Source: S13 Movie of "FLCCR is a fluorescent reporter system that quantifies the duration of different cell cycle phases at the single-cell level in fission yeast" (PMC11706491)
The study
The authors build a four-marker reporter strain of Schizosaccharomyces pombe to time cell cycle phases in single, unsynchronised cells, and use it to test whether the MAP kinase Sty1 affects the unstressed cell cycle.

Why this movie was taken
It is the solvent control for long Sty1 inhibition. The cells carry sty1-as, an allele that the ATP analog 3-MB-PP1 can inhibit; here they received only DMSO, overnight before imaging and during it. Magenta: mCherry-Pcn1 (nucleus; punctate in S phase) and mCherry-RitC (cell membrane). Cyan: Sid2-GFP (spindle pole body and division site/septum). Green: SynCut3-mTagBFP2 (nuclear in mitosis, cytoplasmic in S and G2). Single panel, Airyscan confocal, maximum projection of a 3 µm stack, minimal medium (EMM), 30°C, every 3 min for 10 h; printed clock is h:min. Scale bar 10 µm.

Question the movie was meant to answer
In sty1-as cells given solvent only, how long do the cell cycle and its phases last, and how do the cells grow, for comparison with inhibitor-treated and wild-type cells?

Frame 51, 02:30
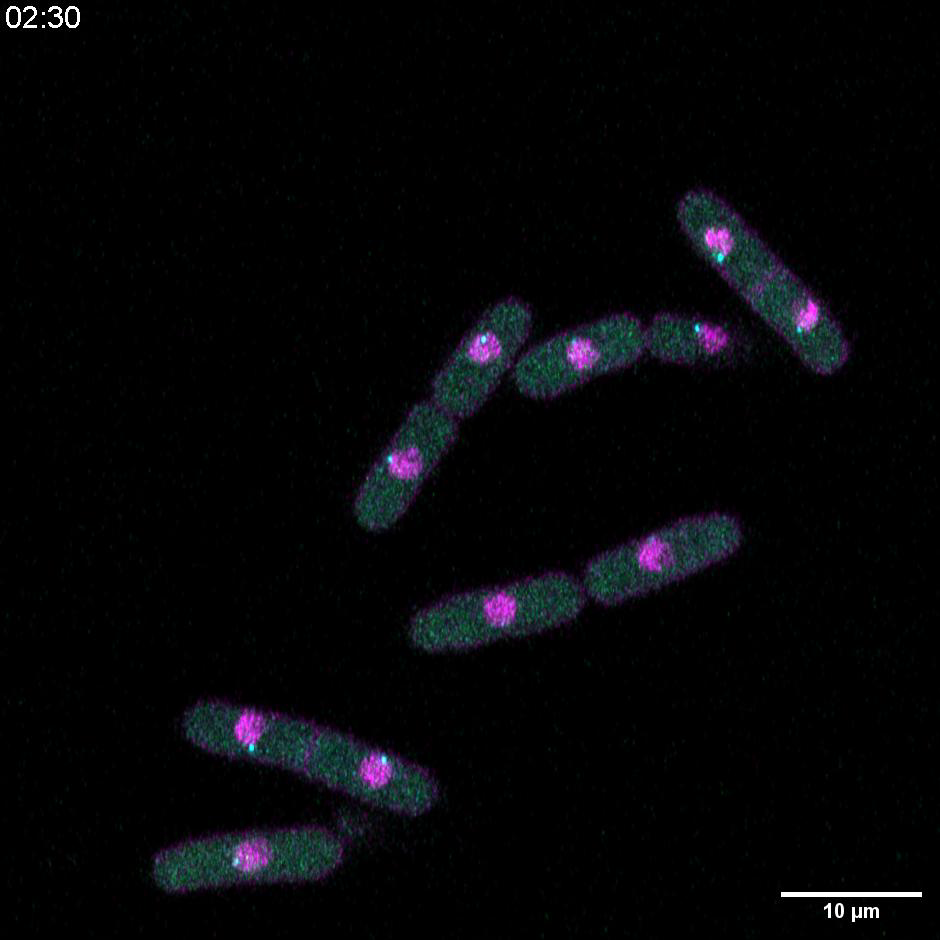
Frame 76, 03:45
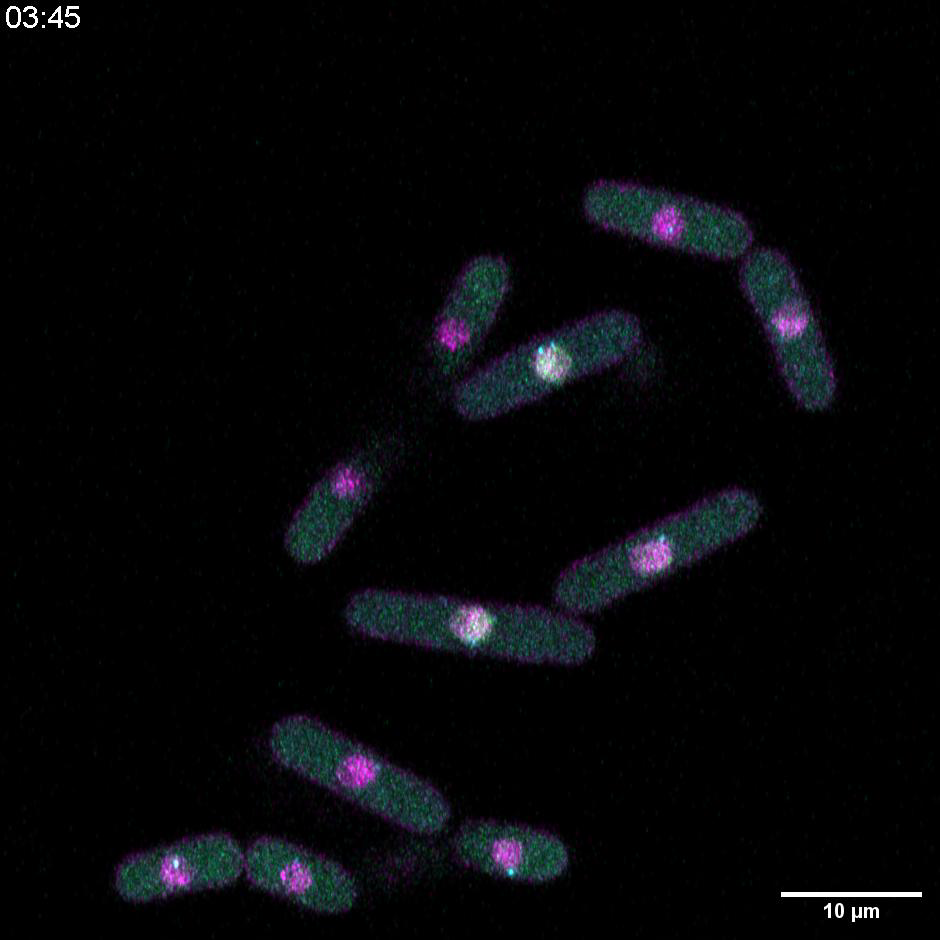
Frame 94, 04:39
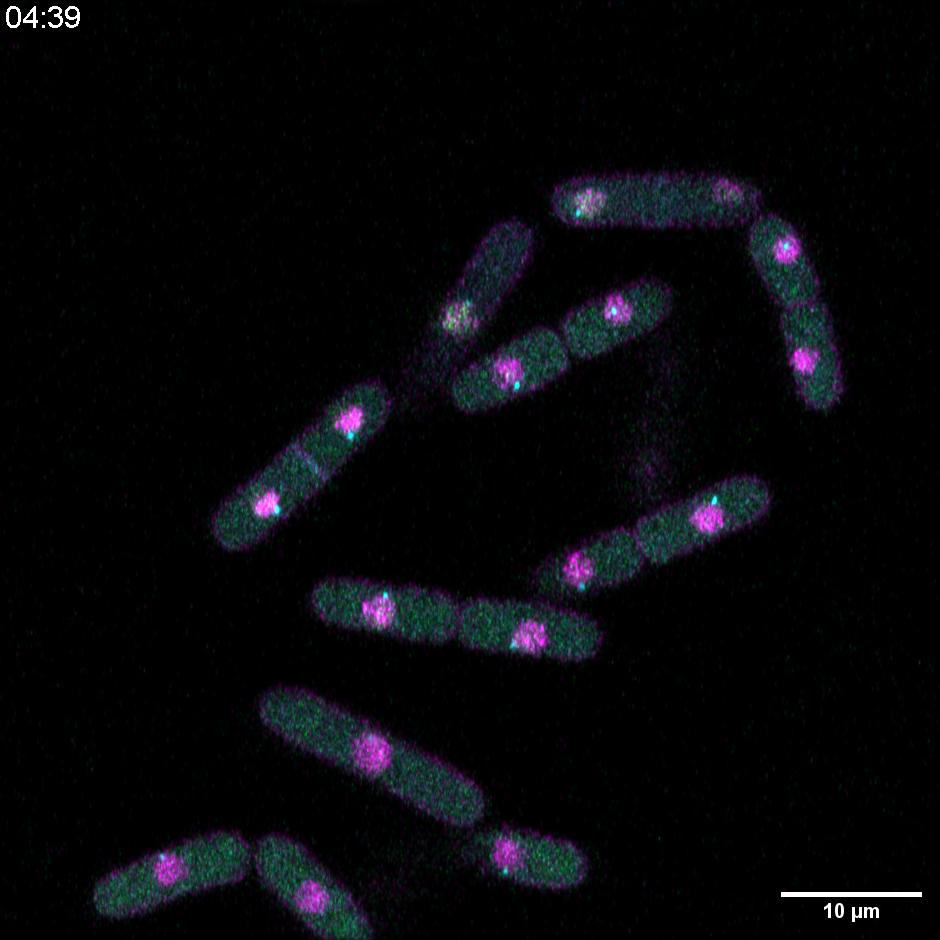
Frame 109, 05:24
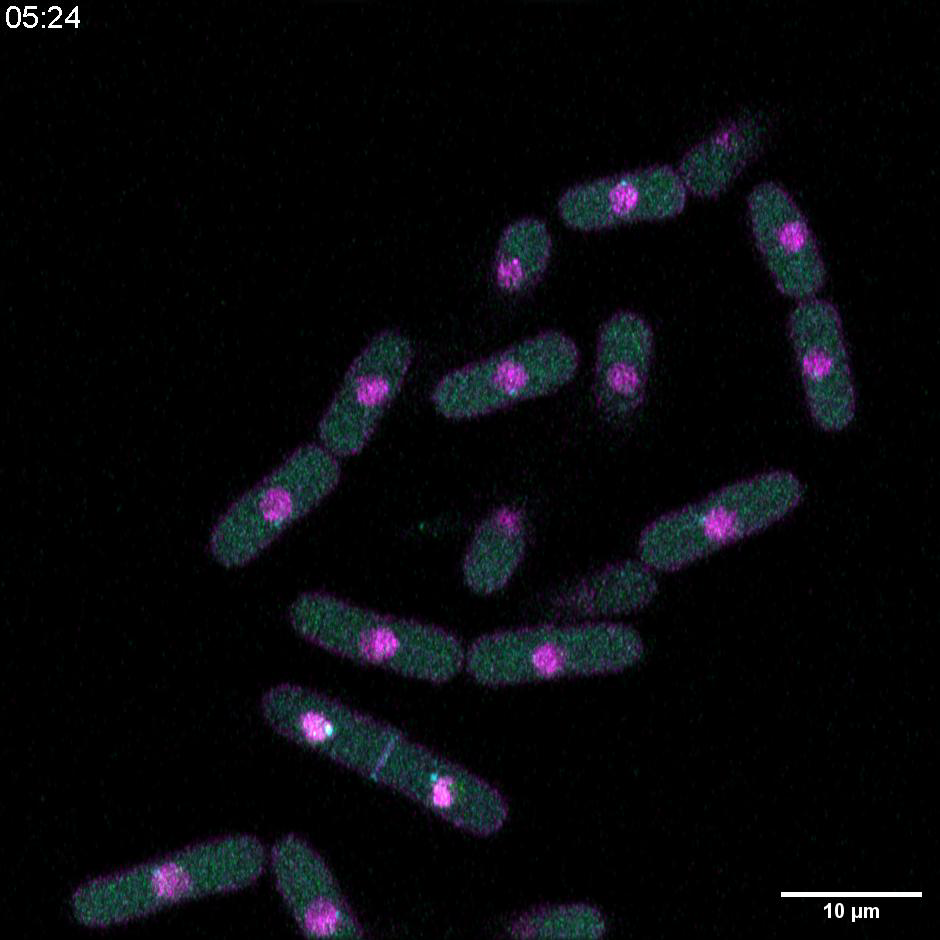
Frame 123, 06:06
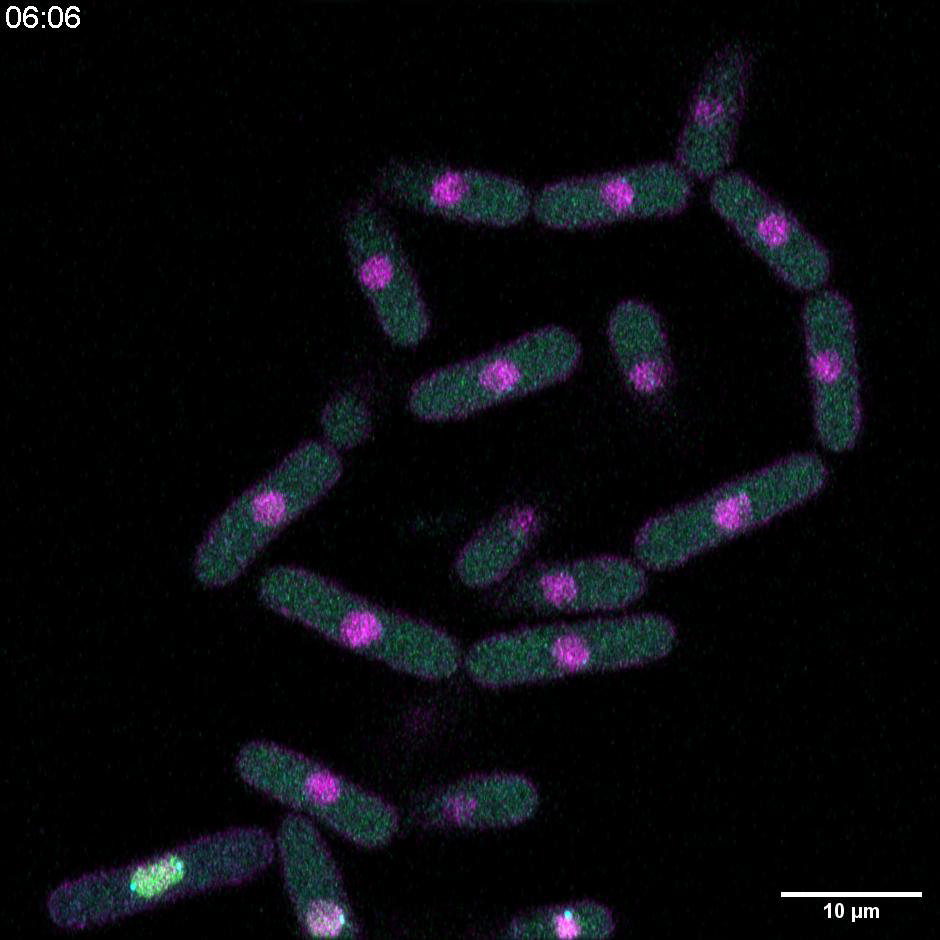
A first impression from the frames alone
Length at division appears to drift down during the movie, as cycles shorten. Seen in frames: measured roughly against the scale bar, the four first-wave cells divide at about 17–19 µm and the isolated cell at about 18 µm. Most flat fourth-wave cells divide at about 14–15.5 µm. The second and third waves are mixed (about 13–19 µm). The notes also give early cycles near 3 h and some later ones of 2.2–2.5 h. Inference: the colony may not be at steady state. Cells may have entered oversized, after a mounting or imaging delay, and then corrected back to a normal size. If so, averages over the whole movie would mix a recovery phase with steady growth, which matters for a control about Sty1, a stress kinase that affects mitotic entry. Slow late cycles are cut off by the end of the movie, and the very first mitotic cell was only about 15.5 µm, so the trend is tentative.

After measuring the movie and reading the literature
Late yeast divisions are shorter, but not faster
In one field of control fission yeast grown from six founder cells, cells divided about 2 µm shorter at the end of ten hours than near the start, but their cycles did not get faster and four of five sister movies show no significant drift, so a small founder sample with ordinary size correction is the likeliest, though untested, explanation.

Two tests that this claim needs were not run: a correction for cells still undivided at the end, and statistics clustered on the six founder cells. The p-values below are therefore optimistic.

Fission yeast elongate to a nearly fixed length, enter mitosis and divide. The first reader suggested that in this solvent control division length drifts down while cycles shorten, perhaps because cells entered the microscope oversized and recovered.

I measured flat cells tip to tip while SynCut3 is nuclear, when each is still one undivided rod. The length drift is present in this field. In 27 objectively filtered events the slope is -0.19 µm/h (rank p=0.026, but linear p=0.069), with binned means of 15.7, 16.2, 15.5 and 14.6 µm. In 37 curated events, not blind to time, it is -0.23 µm/h, with waves of 16.7, 15.9, 15.4 and 14.6 µm. Width has no significant trend.

The second half fails. Twenty-nine automated mother-to-daughter links average 158 min with no trend (rho -0.02).

Nor does the colony shift as one block. Divisions of 13.0–14.5 µm stand beside ones of 16.6–18.7 µm in wave 2. Five of the eight long divisions in waves 2 and 3 come, by position, from one founder; another founder gave the longest, 18.7 µm. About 8 of 11 daughters of long mothers divided shorter than the mother, and 4 of 5 daughters of short mothers divided longer, one barely (a check and curated lengths). This fits size correction, but regression to the mean would look the same, and three long mothers and one short mother went the other way. Undivided cells of 12.9–15.1 µm remain at the last frame, so the final mean is somewhat too low.

A general recovery after mounting should appear in sister movies. Four of five have no significant slope (S1, S7, S9, S14). S11 has a nominal slope, not significant by rank, with an obvious 19 µm outlier at its start. Samples are small, and S9's interval does not exclude the main slope.

In the passages and two figures I opened, the paper plots no time dependence. Its pooled cycle time here is 169.9±22.9 min, and its size table evidently lists inhibitor-treated cells, so this drift would not enter it. A culture snapshot of sty1-as in DMSO gave 14.3±1.1 µm, which favours oversized early cells, but S9 averages 16.5 µm without significant drift.

Best reading, about 55% and inferred: few founders, some long, ordinary size correction, and a truncated last wave. A late change in surroundings (17%) and recovery after mounting (15%) remain open. Many fields, with correction for unfinished cycles, would decide. The finding concerns one field and is scored low.

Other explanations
(1) Recovery after mounting or medium change (about 15%). For: wave 1 averages 16.7 µm against 14.3±1.1 µm for sty1-as DMSO in a culture snapshot (S5F; different method). Against: no significant slope in 4 of 5 movies; no change in cycle time; S9, same strain, averages 16.5 µm without significant drift. Not excluded: samples are small; the acclimation time was not seen in the passages read.
(2) Late change of surroundings (crowding, medium use, light) (about 17%). For: the fall is strongest in the last wave, and spread narrows (Levene p=0.008). Against: S11 and S1 at similar or higher density divide at 15.3 and 15.5 µm late; S14 unchanged. Growth rate not measured.
(3) Measurement or selection (tilt, hand curation, end cut-off alone) (about 8%). For: about half of detected events were excluded; curation was not blind. Against: objective set gives a similar slope; width stable.
(4) sty1-as-specific effect (about 5%). For: movie is sty1-as. Against: no significant drift in S9; the nearest similar trend is in wild type (S11).

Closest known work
Nearest paper opened: PMC11706491 (source; passages and two figures): same strain and condition, pooled values only. Left as new after it: a time trend of division length in one field, not reproduced robustly. Seen only as abstracts, not opened: PMC6488275 (size-dependent division probability corrects deviations; same principle, no drift reported in the abstract), PMC7888708 (deviations corrected by advancing or delaying mitosis), PMC3956294 (division near 14 µm, cdr2 sizer), PMC5342193 (nitrogen stress and lower TORC1 reduce division size; relevant to rival 2). Three searches showed no paper on drift of division length after mounting; that is a limited search.

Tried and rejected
Sid2 septum-line detection: too noisy. Watershed lengths: split dividing cells, and ellipse axes overstated length; replaced by axis tracing with marks checked by eye. A 24.5 µm S11 'cell' was two cells and was dropped. Automated links contain failed lengths and some duplicates; only cycle times were used for the trend, and only usable or curated lengths for mother-daughter counts. My earlier statement that one isolated founder dominates the long class was narrowed to 5 of 8, and the best explanation lowered from 70% to 55%. Not run: censored (Kaplan–Meier) length analysis, founder-clustered test.

